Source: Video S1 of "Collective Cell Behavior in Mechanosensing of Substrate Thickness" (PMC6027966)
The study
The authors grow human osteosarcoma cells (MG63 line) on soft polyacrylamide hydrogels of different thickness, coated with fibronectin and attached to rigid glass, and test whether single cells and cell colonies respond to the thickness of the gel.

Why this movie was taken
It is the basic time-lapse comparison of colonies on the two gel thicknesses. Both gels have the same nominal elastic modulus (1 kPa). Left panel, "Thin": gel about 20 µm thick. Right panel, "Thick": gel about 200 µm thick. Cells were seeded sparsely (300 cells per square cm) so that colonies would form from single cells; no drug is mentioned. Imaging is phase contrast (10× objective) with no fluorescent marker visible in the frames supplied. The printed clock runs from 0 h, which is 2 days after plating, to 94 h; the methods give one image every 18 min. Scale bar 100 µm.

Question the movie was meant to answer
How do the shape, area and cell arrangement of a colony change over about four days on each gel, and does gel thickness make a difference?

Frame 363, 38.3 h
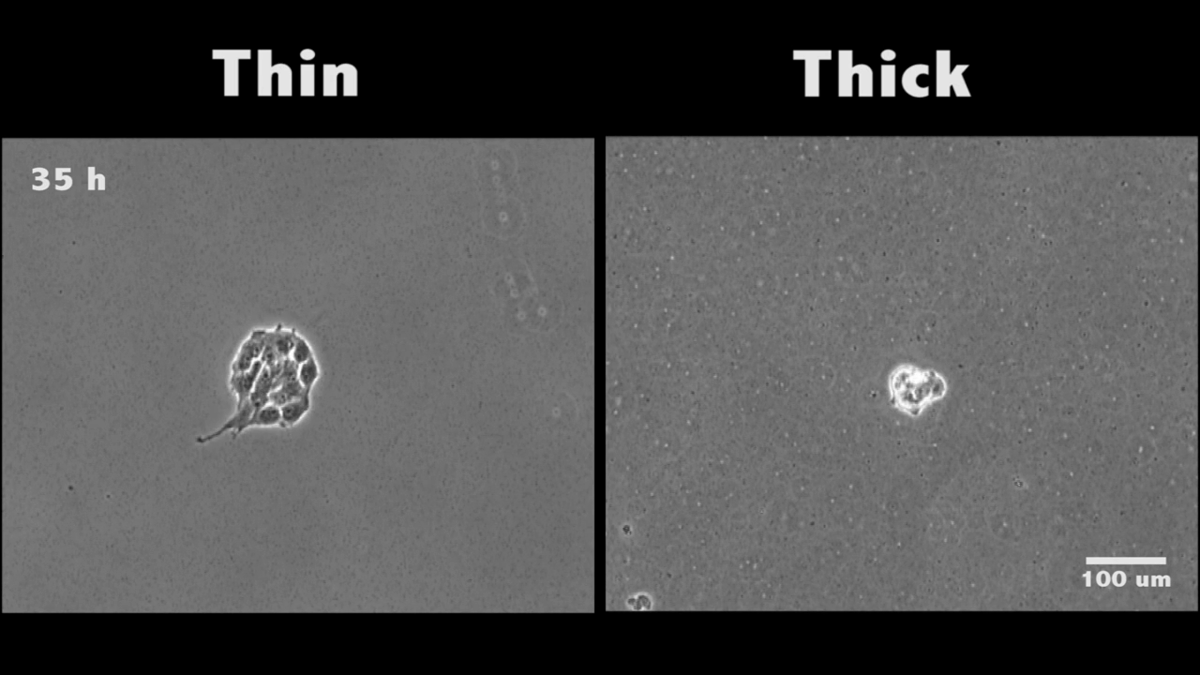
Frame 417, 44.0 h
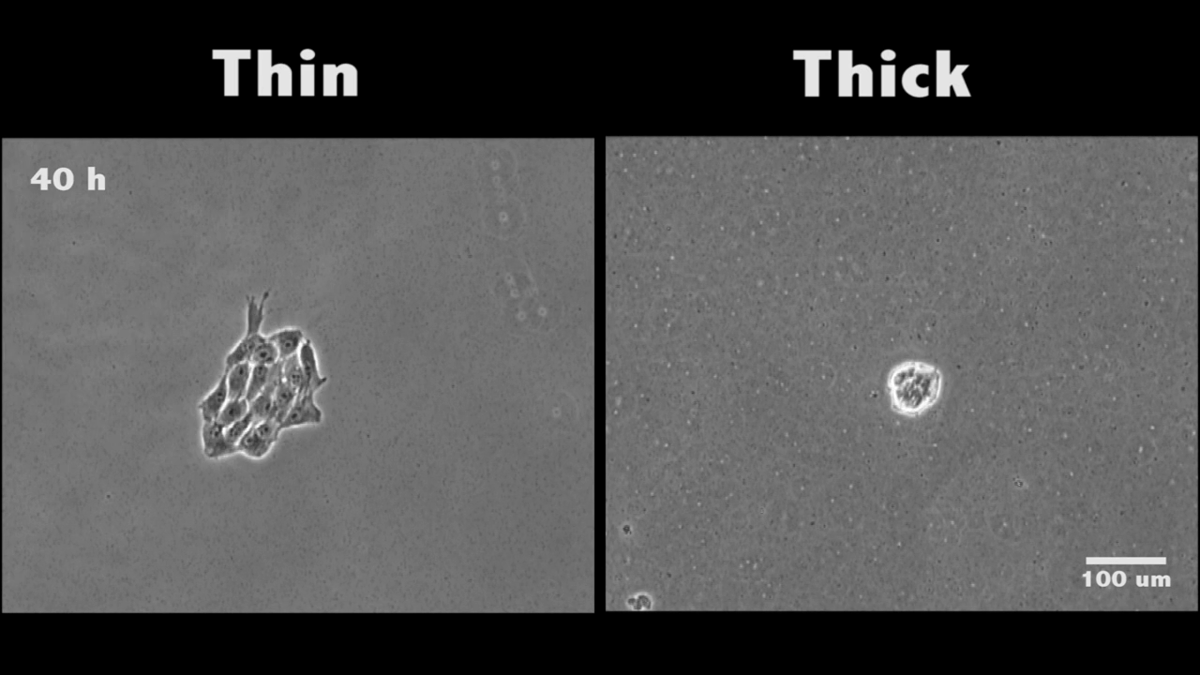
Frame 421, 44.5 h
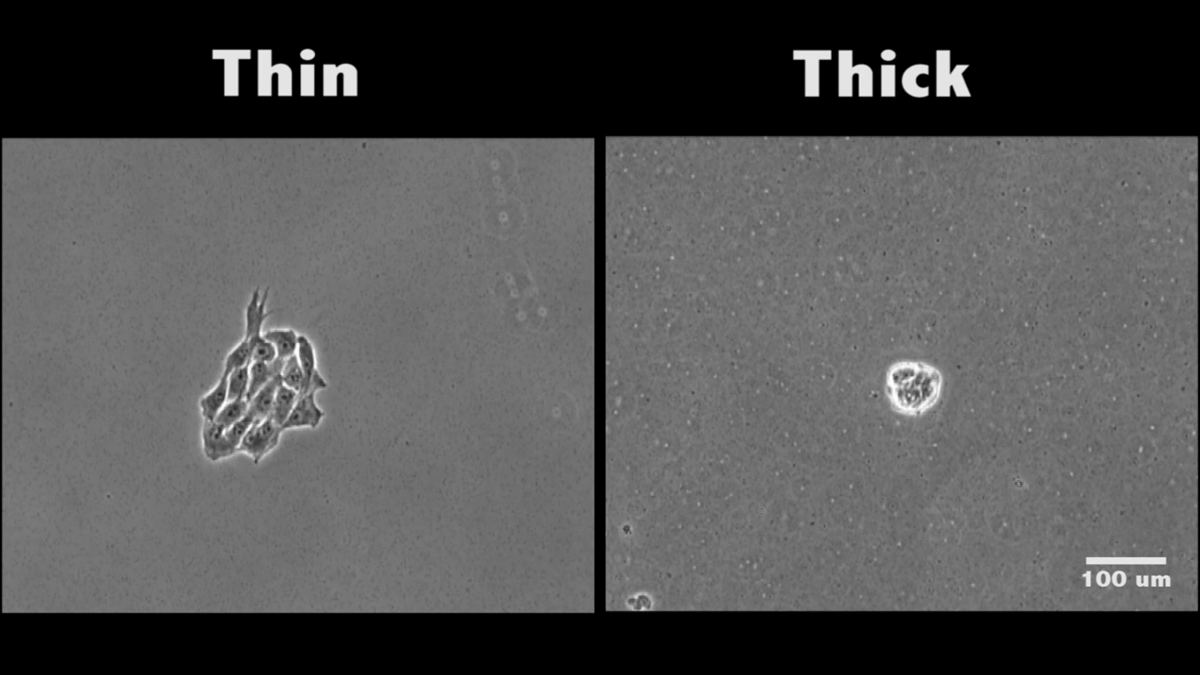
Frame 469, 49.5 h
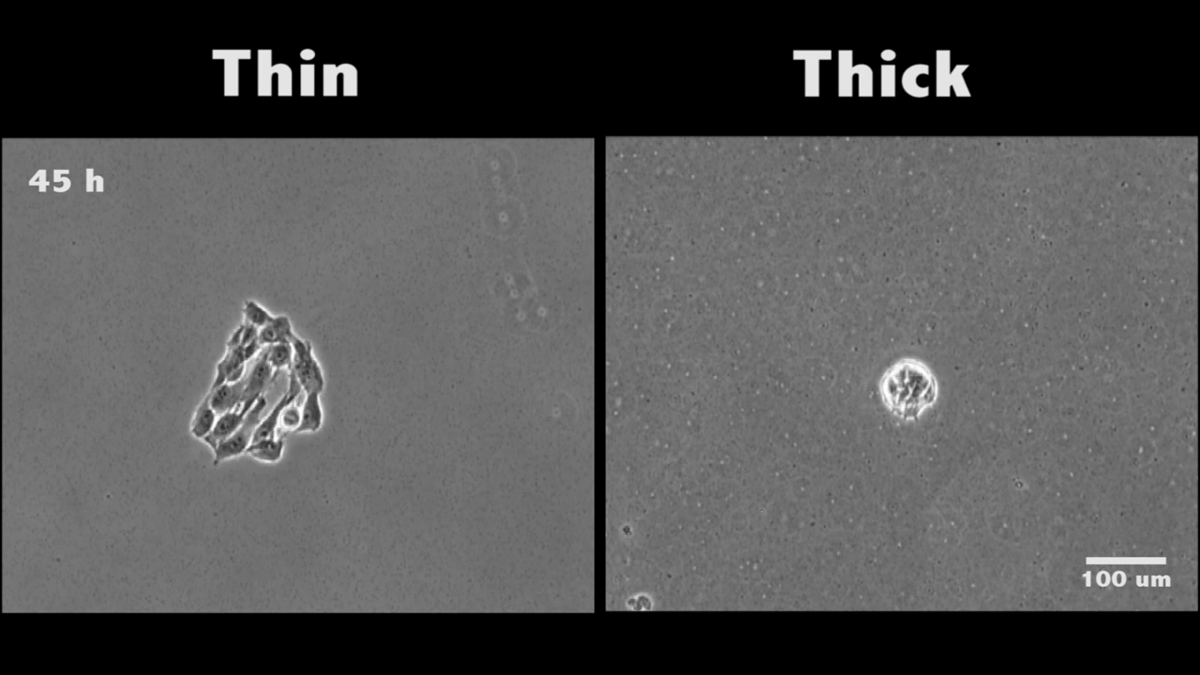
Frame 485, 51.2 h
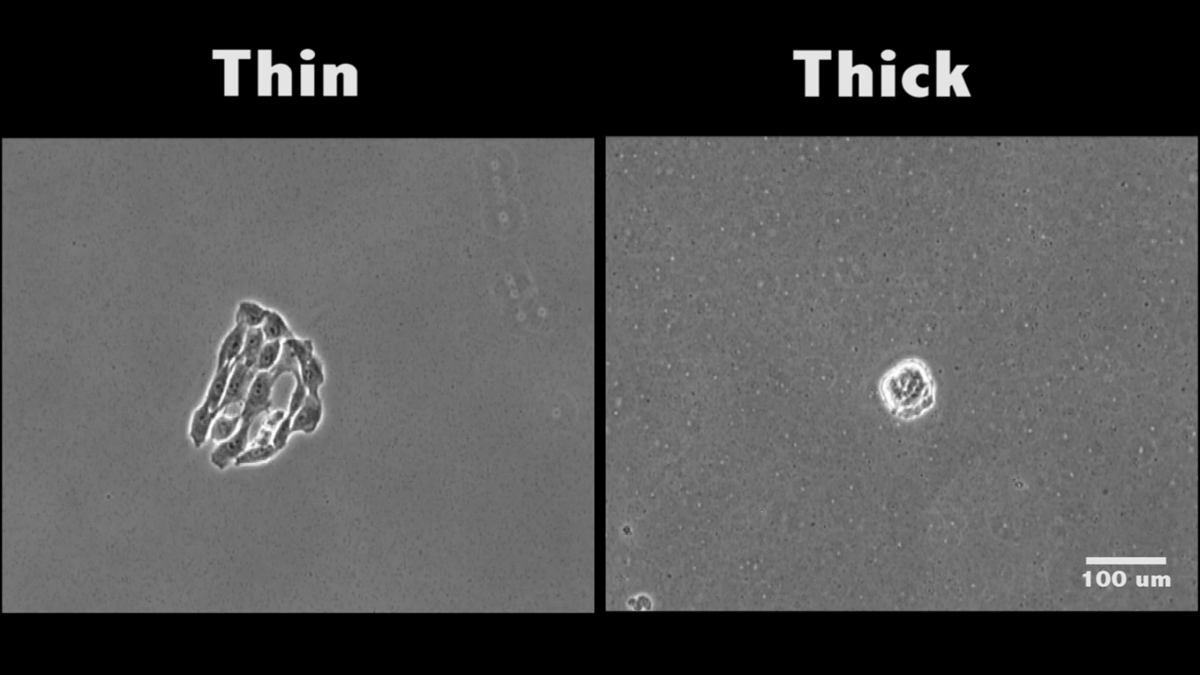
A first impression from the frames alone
Abrupt switch from compact haloed cluster to flat sheet at about 16-18 cells, resembling an active wetting transition. Frames: until about 32-33 h the thin-gel colony is compact with a strong halo and its area follows cell number. Between about 33 and 53 h the halo thins, nuclei become clear, margins turn angular, and area about doubles while the count goes only from about 17 to 20. The thick-gel group later exceeds the same span but never makes this switch. Established: in other epithelial aggregates, spreading versus rounding depends on traction, contractility and colony size, with a critical size. Inference: a growing colony on the thin gel may cross a size at which it is wide enough (about 120-135 µm, several gel thicknesses) to feel the glass and flatten. A delayed, switch-like response says more than a larger final area. A single colony cannot exclude slow fibronectin deposition or adaptation with time.

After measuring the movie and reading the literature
Cell colony flattens within a few hours
One bone-cancer cell colony on a thin soft gel grew slowly as a compact clump for 34 hours and then flattened and doubled its area in about 10 hours, but a second thin-gel colony was already flat when smaller, so what sets the moment is unknown.

Colonies of MG63 cells on a soft gel may heap up or spread into a sheet. The source paper says that colonies on thin gel spread more as they grow. The question was whether the change in Video S1 is a switch, and whether colony size sets it.

The limits come first. Only 1 of 2 independent thin-gel colonies made the switch, and neither height, traction nor local gel thickness could be tested.

In that one colony the change is abrupt. Area doubles every 28 h until 34 h, in 9.5 h between 34 and 44 h, and in about 32 h afterwards. Phase brightness inside the colony, an indirect sign of height, falls by half in about two hours at 34 h, before most of the area is gained. Background intensity and grain are steady, so focus is an unlikely cause. By eye about 15 cells become 21 while area rises 2.5-fold. An automatic count does not show the rise in area per cell, but it splits spread cells. Brightness also fell once earlier, at 4-8 h. The neighbouring thick-gel colony shows no step near 34 h.

A critical number of 16-18 cells is not general. The colony of Video S2, on gel also labelled 20 um, is already flat at 0 h with about 6-8 cells. Its area does accelerate at about 13.5-14 h, near 12,500-13,000 um2, an area close to that of the main colony at its burst. But that colony was flat before, and its rise follows a wave of divisions, so it is not the same event. Thin gels vary widely in thickness, and a size scaled to thickness remains possible.

Other evidence is mixed. Beads under the main colony show no jump (coarse; the scaled version failed), and the paper's averages over 10 colonies rise smoothly. On thick gel, one colony has flat margins by 94 h. In Video S7 large colonies are spread beside small haloed ones, but many fused, and the halo also falls with time at fixed size. A leader protrusion, seen by 33.4 h, coincides with the step and may cause it.

The paper already reports flattening with growth, domes when small and sheets when large. It shows this colony at 0, 30, 60 and 90 h, missing the burst. Theory already links spreading to a critical size. What is left as new is the timing in one colony; its cause is untested. Following many colonies over mapped thickness would decide it.

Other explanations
1. Local gel thickness decides when a colony flattens (about 20% as the whole story). For: 19.5 +/- 5 um, points from roughly 9 to 26 um, and no colonies below 10 um, which could explain mmc3. Against: does not by itself give a change over time. Untested: thickness was not mapped.
2. A leader protrusion starts the spreading, a chance event (about 18%). For: seen by 33.4 h, at the step; the colony elongates along it; a second one appears at the top at about 44 h. Against: the whole interior darkens. Order of cause cannot be tested with one event.
3. Time after plating, fibronectin deposition or adaptation (about 14%). For: in mmc8 the halo of colonies of 4,000-8,000 px falls from about 35 to 26 over the movie. Against one common clock: mmc3 is flat at 0 h; large and small colonies in mmc8 differ in the same frame.
4. Focus or display artefact (under 3%): background steady at 34 h.

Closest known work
PMC6027966 (source, opened): nearest known result. Same: flattening of thin-gel colonies as they grow, dome to sheet, lateral size against thickness. What is left as new is only the timing in one colony: brightness step at 34 h, area burst at 34-44 h.
PMC8786814 (opened at wetting passages): theory in which traction against contractility gives a critical size for spreading or retraction, citing the active wetting experiments as Ref. 18. Differs: monolayer model, no gel thickness, no heaped growing colony.
PMC12442610 and PMC11908352 (openings only, not opened): active wetting of breast spheroids. The original active wetting experiment was not returned by the searches and was not read.

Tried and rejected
Local-variance masks enclosed background; replaced. Automatic counts split spread cells; rejected, but they go against an area-per-cell jump. Halo and shape against size in mmc8 gave no clean threshold: shape already falls with size in frame 1 through merging, so no size cut-off is claimed. Bead motion scaled to the colony mask returned no output, so that test is missing; an earlier script also returned none. My first report said mmc3 had no comparable event; a check shows an area acceleration there at 13.5-14 h, now reported. The claim that thick-gel groups never switch holds for the main movie only: mmc4's thick colony has flat margins at 94 h. mmc4 and mmc6 thin panels rejected as replicates.

